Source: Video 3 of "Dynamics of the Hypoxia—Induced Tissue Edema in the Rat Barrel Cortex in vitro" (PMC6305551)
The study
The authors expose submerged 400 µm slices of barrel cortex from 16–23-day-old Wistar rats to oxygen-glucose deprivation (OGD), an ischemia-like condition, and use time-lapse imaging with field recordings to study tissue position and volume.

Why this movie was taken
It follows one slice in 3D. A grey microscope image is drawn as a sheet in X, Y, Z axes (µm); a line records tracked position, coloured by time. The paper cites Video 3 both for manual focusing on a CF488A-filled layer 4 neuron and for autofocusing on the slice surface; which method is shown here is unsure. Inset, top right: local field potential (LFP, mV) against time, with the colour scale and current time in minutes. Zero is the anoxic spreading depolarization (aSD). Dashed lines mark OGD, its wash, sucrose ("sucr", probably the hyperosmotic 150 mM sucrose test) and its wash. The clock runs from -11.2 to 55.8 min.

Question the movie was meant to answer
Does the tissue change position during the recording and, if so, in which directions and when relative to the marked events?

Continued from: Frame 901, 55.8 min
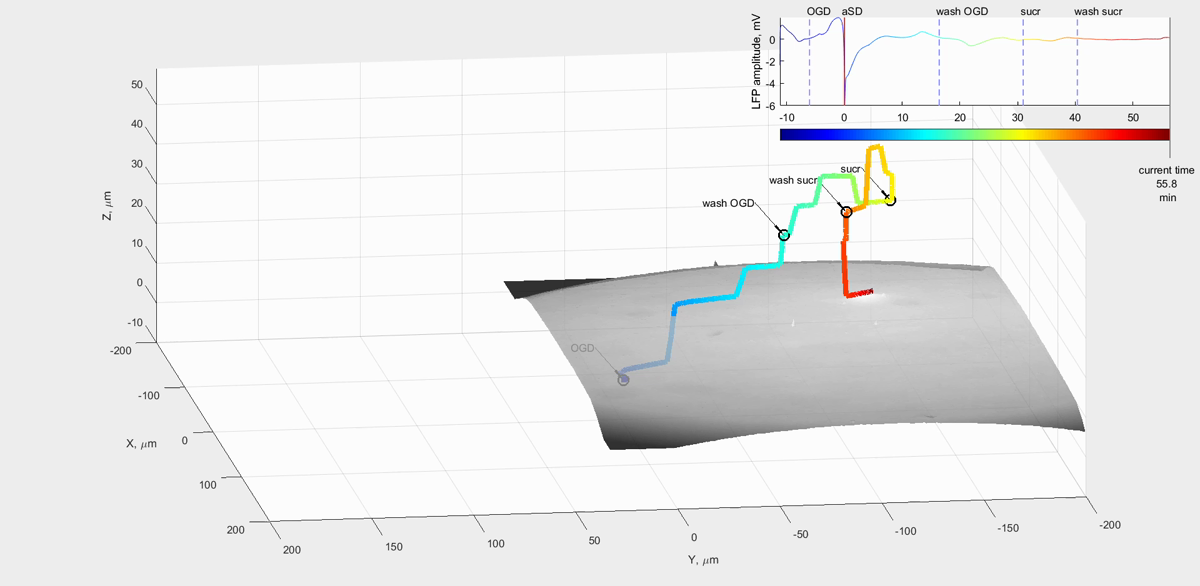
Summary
In cortex, ATP-driven Na⁺/K⁺ pumps hold back salt entry and thus cell swelling. OGD, from about -6 min, starves these pumps. At zero the cells depolarize together: the LFP collapses, and within the same half minute the tissue shifts about 7 µm toward negative X. X motion continues at 4-5 µm/min; a slide toward negative Y joins it after about a minute and reaches 5-7 µm/min, and height rises in steps. Neighbouring features also move apart during OGD, so the tissue stretches. Depolarized neurons and glia probably gain Na⁺, Cl⁻ and water.

OGD wash at 16.4 min does not promptly stop this: the site rises until about 21 min, to roughly 42 µm, while its slide eases gradually, to 1-2 µm/min by 31 min. Sucrose, from 31 min, turns the slide back by about 25 µm along Y and about 20 µm along X, probably by drawing water from cells, astrocytes most readily. During its wash, from 40.4 min, the site returns about half the Y distance. It ends about 130 µm toward negative Y, 50 µm toward negative X and 15 µm up. Height steps all last about 0.7 min whatever their size, so their timing follows refocusing.

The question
Yes, the tissue changes position: clearly in Y and X, less reliably in Z. The site holds within 1-3 µm before the depolarization (-11.2 to -2.69 min), shifts in X as the LFP collapses (0.143-0.292 min), and slides in X and Y by 6.55 min and lifts by 7.29 min. It moves on through OGD and early wash (24.6 min), reverses during sucrose (34.8-43 min), partly resumes after its wash (52.1 min), and ends displaced (55.8 min). Refocusing and sucrose's refractive index interfere with Z. Swelling as the cause is supported by the stretch during OGD and by the sucrose reversal, but one small field in one slice cannot exclude some slipping, rotation or curling. In another slice of this study, the cortical surface and the deep border move apart from the depolarization onward, which slipping cannot explain.

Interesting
1. Movement begins with the electrical collapse, along one axis, and turns toward a second axis about a minute later. Cells may swell unevenly as the depolarization crosses the slice, with bath water expanding it later. I am confident of the timing and only moderately of the cause. Measuring extracellular space with TMA⁺ diffusion, while mapping the depolarization front and tissue motion over a wider field, would test this.

2. Displacement outlasts the return of oxygen and glucose, though its pace gradually falls. Injured membranes may leak Na⁺ faster than pumps export it; slow exchange or slipping could contribute. My confidence is moderate. Varying OGD duration, imaging ATP and intracellular Na⁺, and blocking Na⁺/K⁺/Cl⁻ entry would help.

3. Sucrose reverses only about 25 µm of roughly 140 µm of Y slide, and its wash restores about half of that. One reason may be that hyperosmotic fluid shrinks astrocytes but, in other slices, did not reverse neuronal swelling after OGD [PMC8536653]; mechanical locking or too brief an exposure could also explain it. The reversal is clear, but its cause is only moderately certain. Imaging labelled astrocytes and neurons in sucrose, with no-OGD controls, several fiducial markers and an anchored slice, would separate these; calibrated focus would clarify height.

